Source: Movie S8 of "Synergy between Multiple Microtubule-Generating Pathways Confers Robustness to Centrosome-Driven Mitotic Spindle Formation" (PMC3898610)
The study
The authors film mitosis in living Drosophila syncytial embryos, where many nuclei divide together in a common cytoplasm, and use mutants, injected interfering antibodies and cold treatment to ask where spindle microtubules come from.

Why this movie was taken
It combines cold treatment with inhibition of Augmin, a complex known from earlier work to act in nucleating microtubules from existing ones. Embryos at metaphase were put on ice for 90 min in total to depolymerise microtubules, and were injected with antibodies against the Augmin subunit Dgt6 (the methods describe injection after 75 min, then 15 min more on ice). Imaging typically began about 30 s after removal from the cold, at 22°C. Panel A (left): Tubulin-GFP (green, microtubules) and Histone-RFP (red, chromatin). Panel B (right): a different embryo with EB1-GFP (grey), which marks growing microtubule plus ends. Spinning disc confocal, five slices per stack. Each field is 42.75 × 42.75 µm. The printed clock runs from 00:00 to 05:36, apparently min:s.

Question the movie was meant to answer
When Augmin is inhibited, where do microtubules grow after cold treatment, and how does their arrangement change over time relative to the chromatin and centrosomes?

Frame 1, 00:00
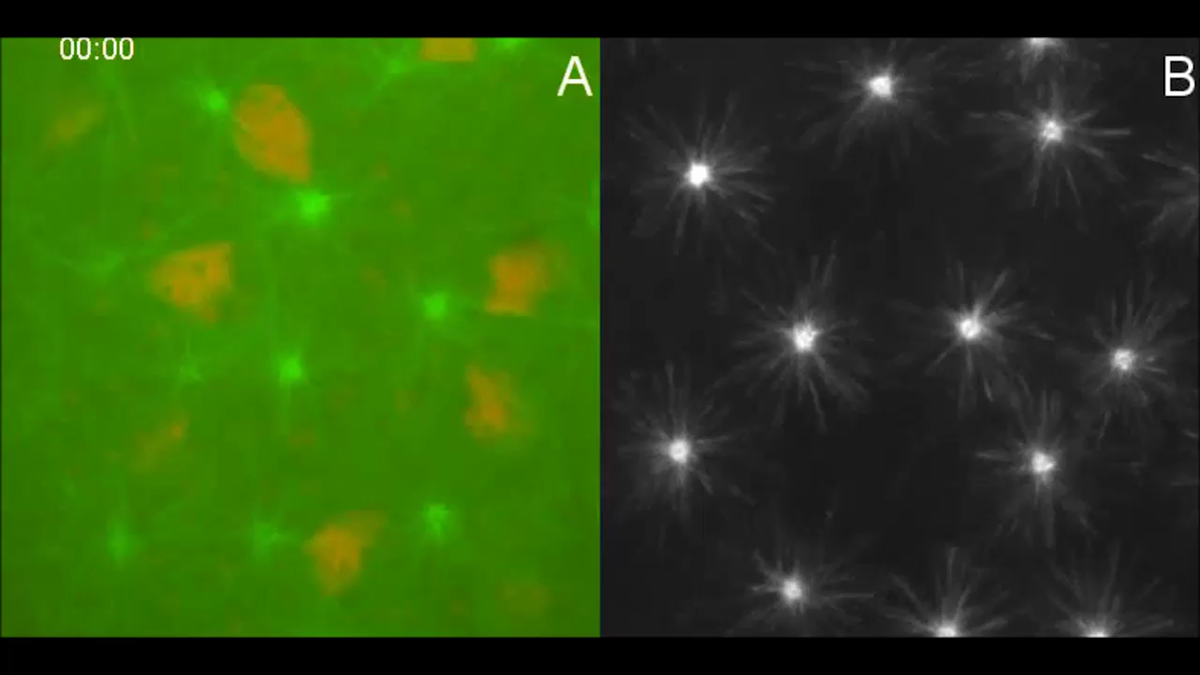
In the syncytial fly embryo, many mitotic nuclei share one cytoplasm, each normally held in a bipolar spindle between two centrosomes. Centrosomes nucleate microtubules through γ-tubulin complexes, and in other work Augmin recruits these complexes to existing microtubules, so that new ones branch off and thicken the spindle. Microtubules can also form near chromatin. Ice strips the spindle back to soluble tubulin, and anti-Dgt6 is meant to block Augmin amplification, so rewarming tests what the remaining sources can build.

Regrowth has already begun, as imaging typically starts about 30 s after rewarming, and centrosomes dominate it. EB1 is concentrated at each centrosome and forms streaks radiating in many directions, consistent with plus ends growing outward. Tubulin-GFP shows smaller, fainter asters over a high diffuse background, probably largely unpolymerised tubulin. The chromatin remains condensed in irregular masses, without a clear metaphase plate or an organised spindle. One mass lies between two asters, but no dense microtubule array surrounds it or the others. EB1 is similarly sparse between asters, although panel B has no chromatin marker, so those gaps cannot be assigned to chromosomes. Without an uninjected control here, the missing spindle cannot yet be attributed to Augmin loss; it may simply be early.

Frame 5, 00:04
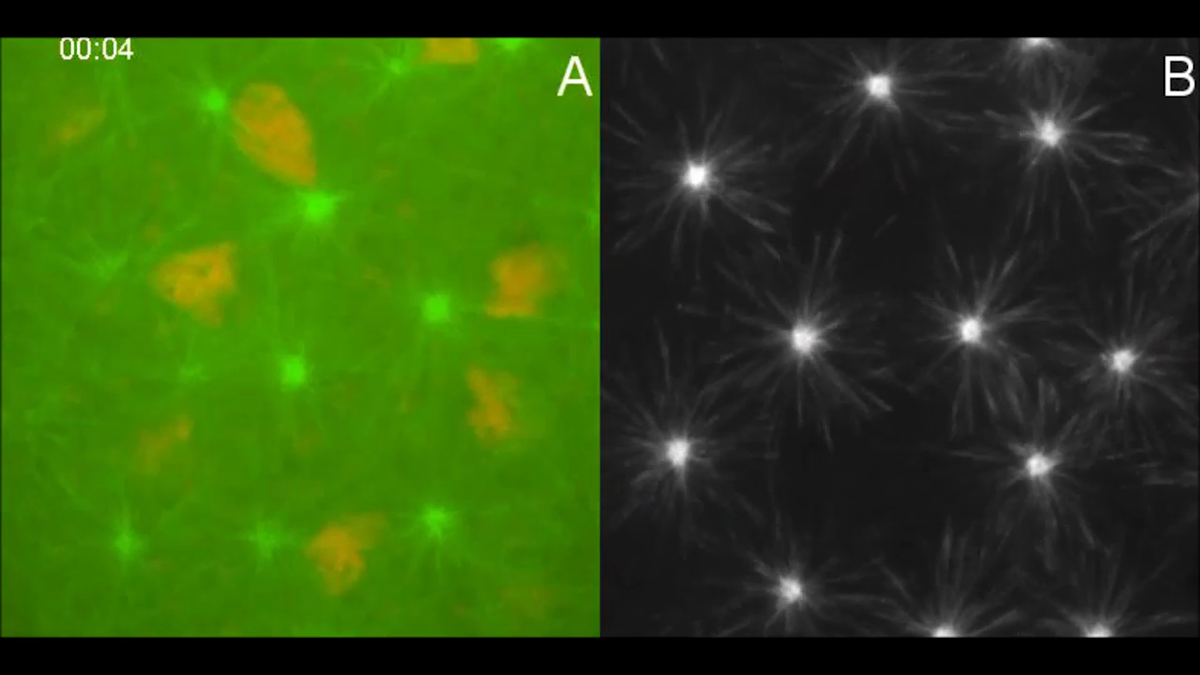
Centrosomal microtubules are elongating quickly from their plus ends. In panel B, EB1 streaks reach farther from nearly every centrosome than they did four seconds ago, by very roughly 1 to 2 µm, and they spread apart as they move outward. A front this coherent suggests that rewarming released many microtubules to grow at about the same time, with abundant free tubulin probably feeding them. Streaks from some neighbouring asters now approach or interleave, while other spaces between asters stay almost free of EB1. The new growth therefore looks like extension from centrosomes rather than separate nucleation in the cytoplasm.

Tubulin-GFP agrees more weakly: several asters are slightly brighter and have clearer short rays, still over a high background. The chromatin masses keep their shapes and positions, and no dense array has formed around them. Four seconds is too short to tell whether Augmin inhibition blocks growth there or whether that growth simply comes later.

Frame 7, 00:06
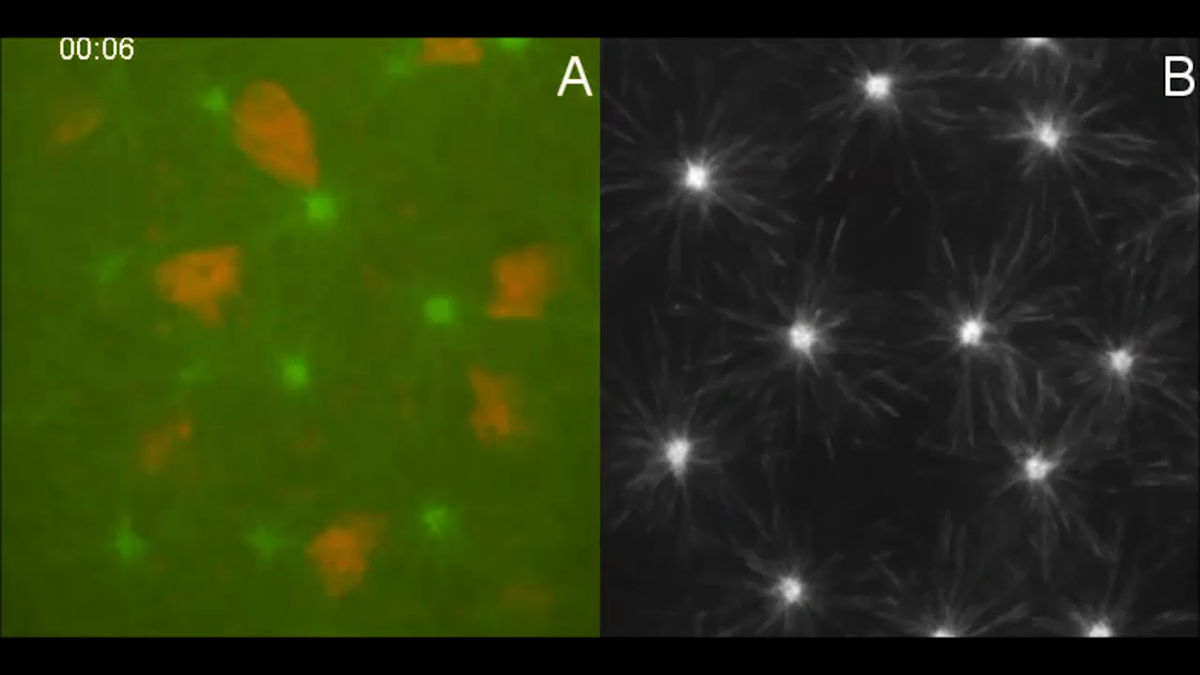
Centrosomal microtubules are still extending. The outer EB1 streaks have moved slightly farther from many asters and look more separate from the bright centrosomes, as expected of plus ends carrying EB1 outward while the older lattice behind them loses it. More streaks now enter the spaces between asters. Most still point back toward a centrosome, so they are best read as arriving plus ends rather than new nucleation, although their origins cannot all be traced.

Tubulin-GFP dims across panel A, and its fine astral rays become hard to see, but this is probably not microtubule loss: depolymerisation should return tubulin to the cytoplasm, yet the diffuse background falls too, pointing to a change in detection or display. The slight aster brightening noted at 00:04 is therefore weak evidence of growth. The chromatin masses remain condensed and in place, without a dense surrounding array, so whether chromatin-associated growth is blocked or merely late remains open.

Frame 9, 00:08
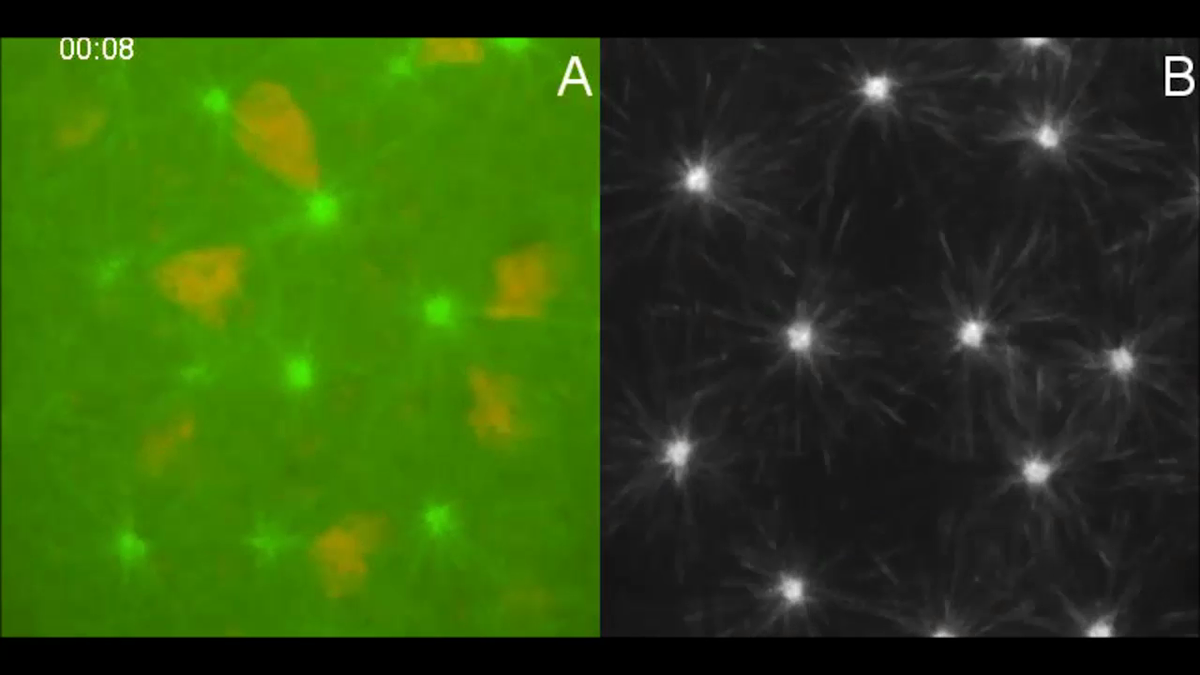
Centrosomes remain the main visible source of microtubules, and their asters change only modestly in these two seconds. In panel B, EB1 streaks still radiate from every centrosome, and some outer ones lie slightly farther out and are more dispersed. EB1 also stays concentrated at the centrosomes. This probably means new plus ends keep starting there while the first wave travels outward, although individual births cannot be resolved. Some regions between asters remain nearly free of EB1.

Tubulin-GFP rebounds at the asters and throughout the cytoplasm together, and short astral rays are visible again. Polymerisation would shift tubulin into microtubules, not brighten the whole cytoplasm, so this supports the earlier reading that the dimming was a detection or display change. The rise over chromatin likewise matches the background and is not evidence of local assembly. The condensed chromatin stays in place without a dense surrounding array, leaving blocked versus delayed growth unresolved.

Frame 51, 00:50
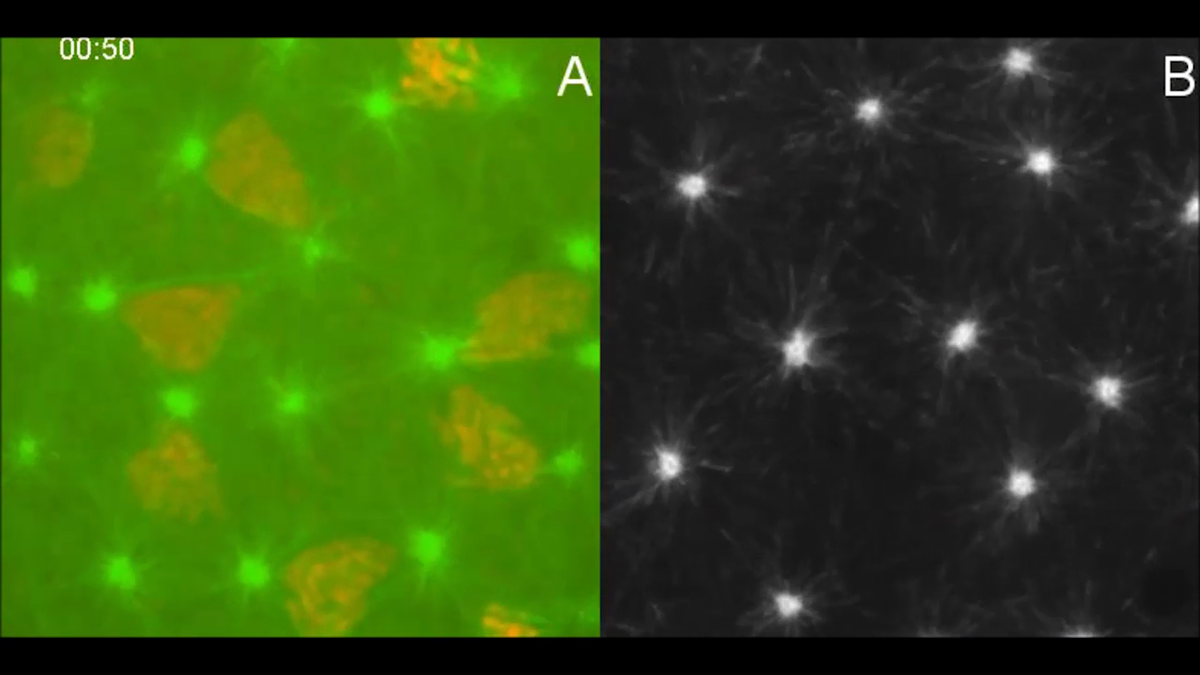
The first synchronous wave of growth from the centrosomes has passed, and the asters now appear to be turning over. In panel B, the long EB1 streaks spread into the spaces between asters and thin out over roughly the first 20 s. Later comets are mostly shorter, sparser and less aligned, while the centrosomes stay bright. Centrosomes therefore probably keep starting microtubules, with growth and catastrophe now out of step and perhaps less free tubulin available.

Tubulin-GFP shows stronger asters and a thin bundle running between two centrosomes along the edge of one chromatin mass, with a similar strand beside another. These look like centrosomal microtubules reaching or skirting chromatin. Chromatin masses appear larger and more thread-like, but extra centrosomes appear too, so a focus shift probably explains much of this and some of the aster brightening.

Still no dense array surrounds chromatin. Continued absence makes mere delay somewhat less likely, but without a control it does not show that Augmin loss is the cause.

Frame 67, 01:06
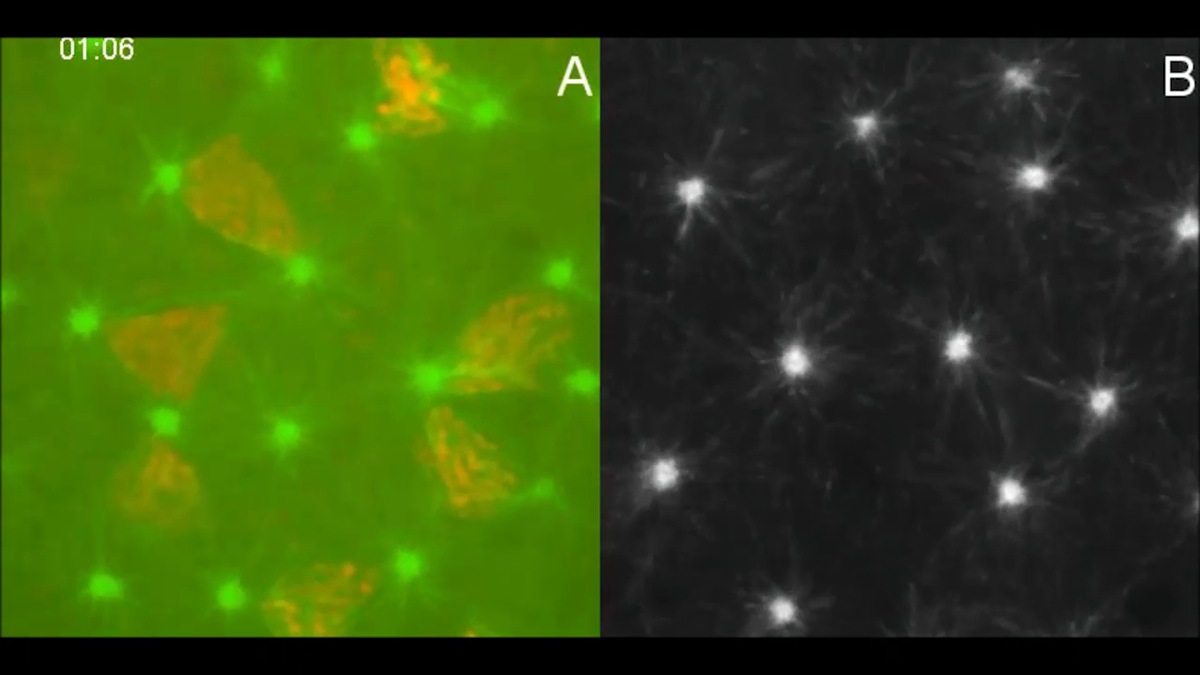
Asters keep turning over, and some centrosomal microtubules now seem to be engaging chromatin. In the right-hand nucleus of panel A, Tubulin-GFP strands run from the adjacent centrosome into the near side of the chromatin mass, and by 01:06 they lie among its threads. Because they trace back to the centrosome, they look like astral microtubules growing inward, perhaps to be captured by kinetochores, rather than growth seeded at chromatin. The thin strand between two other centrosomes weakens, so such links may be short-lived, although focus is also shifting: one mass at the edge fades out.

In panel B, EB1 comets remain mostly short and radial, with a few longer streaks bridging neighbouring asters, while EB1 stays concentrated at the centrosomes. This fits continued initiation there without another synchronous wave.

The centrosomes flanking the clearest nuclei keep about the same spacing while the whole field drifts, so there is no sign of spindle elongation. Chromatin still lacks a dense array, consistent with poor amplification without Augmin, but not proof of it.

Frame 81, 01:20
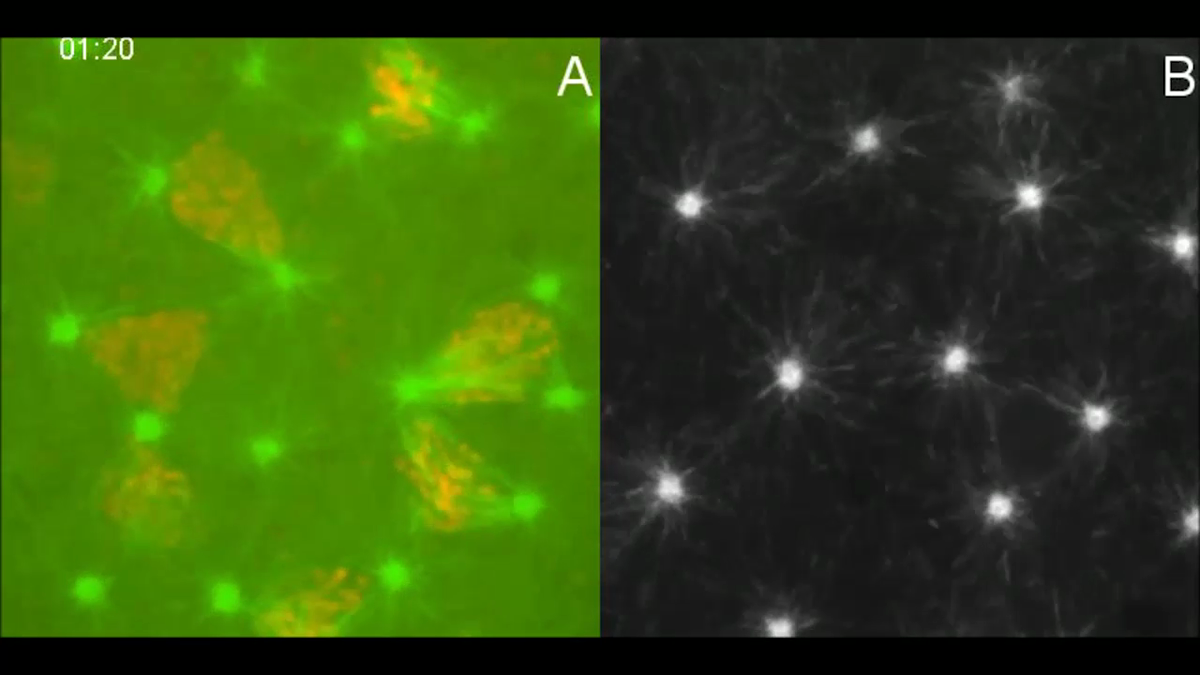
Centrosomal microtubules are gathering into bundles aimed at chromatin, the first hint of half-spindle-like organisation. In the right-hand nucleus of panel A, the strands noted at 01:06 thicken progressively into a fan that spreads from one centrosome deep among the chromatin threads. In the nucleus below, strands now link the chromatin to its outer centrosome, though that centrosome also brightens as focus shifts. Because the fans converge on centrosomes, astral microtubules are probably being selectively stabilised, perhaps by kinetochore capture and bundling. Growth seeded near chromatin and then joined to them cannot be excluded.

The response is uneven: the left-hand masses still lack internal bundles, and strands mainly skirt their edges. In panel B, EB1 streaks repeatedly follow similar paths between three centrosomes, bordering an EB1-poor area that may be a nucleus.

Centrosome spacing around the right-hand nucleus is essentially unchanged, so no elongation accompanies this. The earlier "no dense array" now needs qualifying: local arrays are forming, but from centrosomes.

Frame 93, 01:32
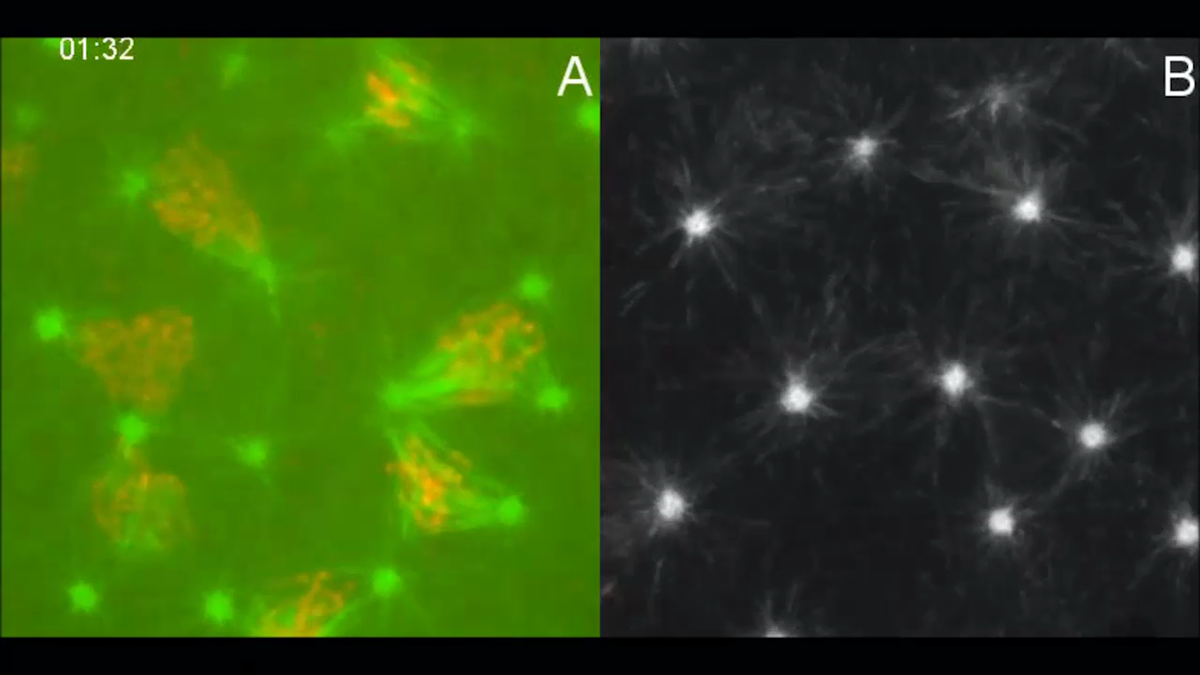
Centrosomal microtubules keep consolidating on chromatin, and half-spindle-like arrays are appearing at more nuclei. The right-hand nucleus keeps its fan from one centrosome deep into the chromatin. In the nucleus below, Tubulin-GFP strands become more distinct among the threads and toward its outer centrosome, while the topmost nucleus gains clearer bundles beside its chromatin. The upper-left mass, which lacked bundles at 01:20, now has a short fan at the tip nearest one centrosome. Several centrosomes dim as focus shifts, so some of this may be bundles entering the optical plane. Persistence of the fans still favours stabilisation of centrosomal microtubules, probably by chromosome attachment, but does not rule out local growth.

In panel B, comets begin to bridge the upper-right pair of centrosomes, whose spacing widens by about 0.6 µm. Outward sliding could separate them, although the upper centrosome also dims, so tilt or focus may contribute. EB1 streaks also interleave between the two central asters. The EB1-poor area between three centrosomes remains bordered by comet paths, with no separate internal focus of growth. Around the right-hand nucleus of panel A, spacing barely changes, so organisation there needs no pole separation.

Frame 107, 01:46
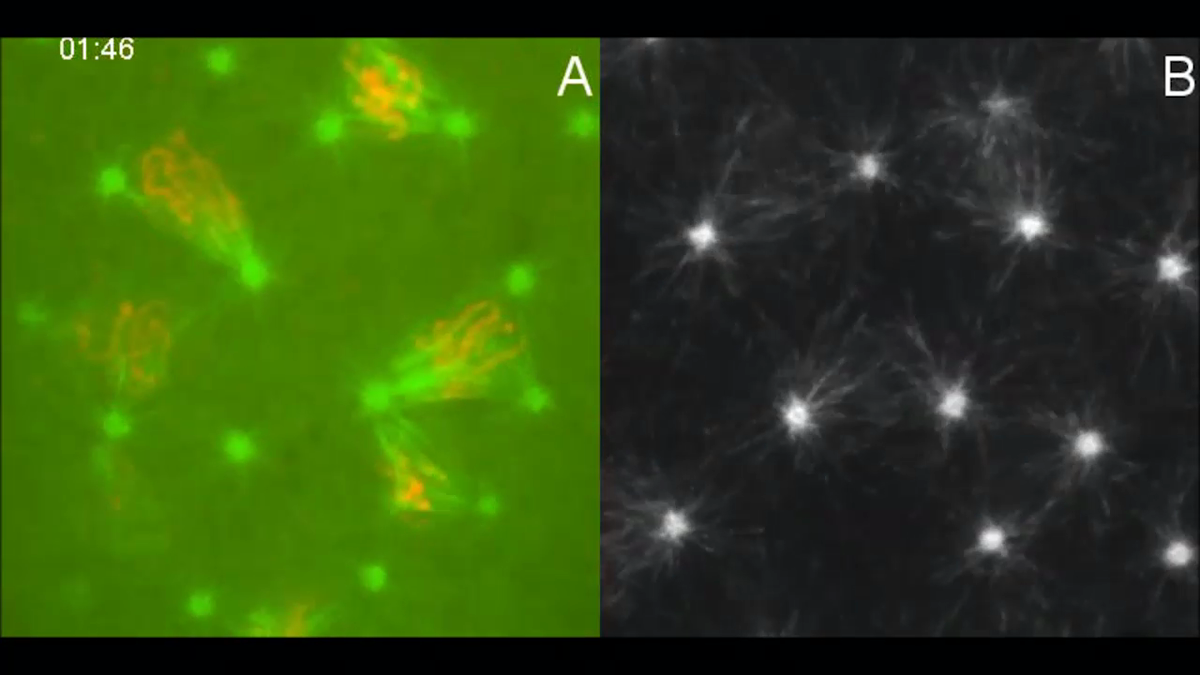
Centrosomal asters are becoming lopsided, with growth and stable bundles increasingly biased toward particular targets. In panel B, EB1 streaks from the two central centrosomes lengthen and slant toward a shared region between and beyond them, while EB1 between the upper-right pair rises clearly. Panel A shows bundles entering chromatin, so these EB1-rich zones may be developing half-spindles. The EB1-poor area between three other centrosomes is still empty inside; comet paths along one side fade after about 01:40, while streaks between its two lower-right centrosomes persist. It may still be a nucleus whose chromatin has not yet been penetrated, but panel B cannot show this.

In the upper-left nucleus, the fan now joins a bright centrosome and runs along the chromatin, whose threads lie roughly parallel to it. Attachment may be aligning chromosome arms, although an abrupt focus shift after 01:40 also sharpens them. This nucleus's other centrosome still sends little inward, and the right-hand nucleus remains similarly one-sided, with its centrosome spacing nearly constant. Centrosomes are thus building uneven, incomplete spindles, with no clear independent microtubule focus at chromatin.

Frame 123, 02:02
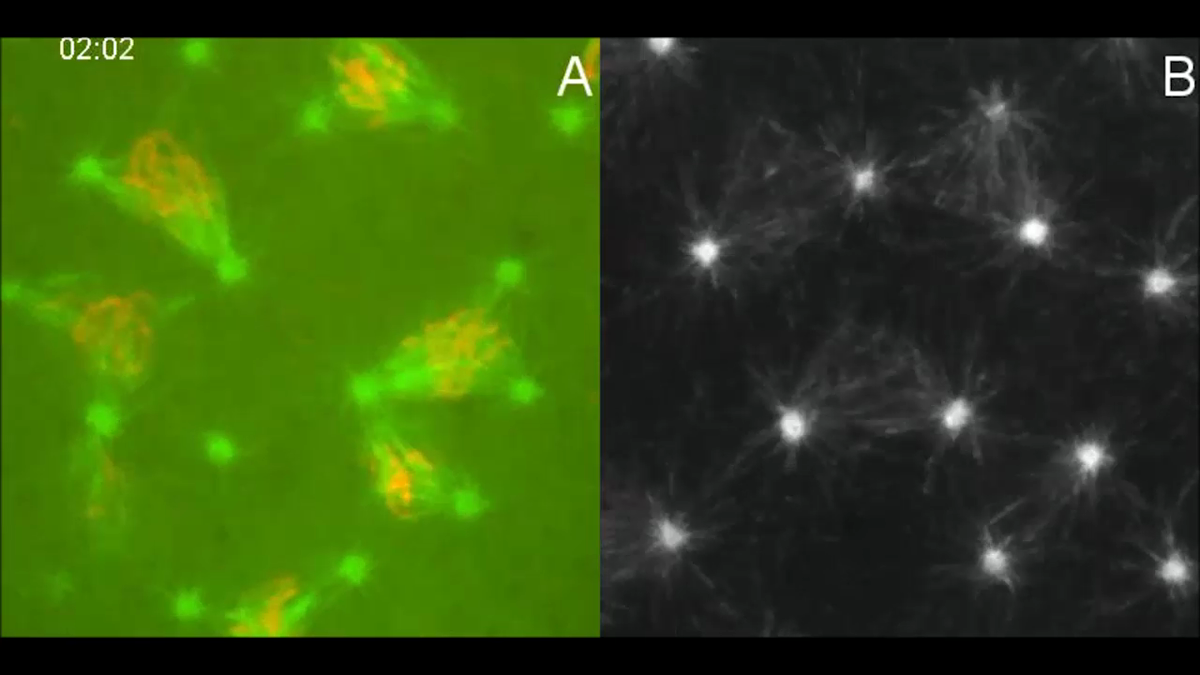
Half-spindles are now being completed from their second pole, so several nuclei are becoming roughly bipolar. In the upper-left nucleus of panel A, the centrosome that sent little inward at 01:46 develops Tubulin-GFP bundles from about 01:56, and both poles connect to chromatin by 02:02. The right-hand nucleus also gains strands from its far-side centrosomes, but its strongest fan still comes from the original pole, which feeds the nucleus below too. With one pole serving two nuclei and three around one, this organisation may become multipolar. Chromatin in both nuclei looks more compact, perhaps because opposing attachments balance the pull, although focus also shifts.

In panel B, EB1 streaks from the two central centrosomes extend and meet in an arched array by about 01:54, which then persists; similar arrays occupy two pairs above. Their comets become hard to trace individually, so nucleation within the arrays cannot be excluded, but no separate focus appears. Pole spacing changes little, so spindles are filling in rather than clearly elongating.

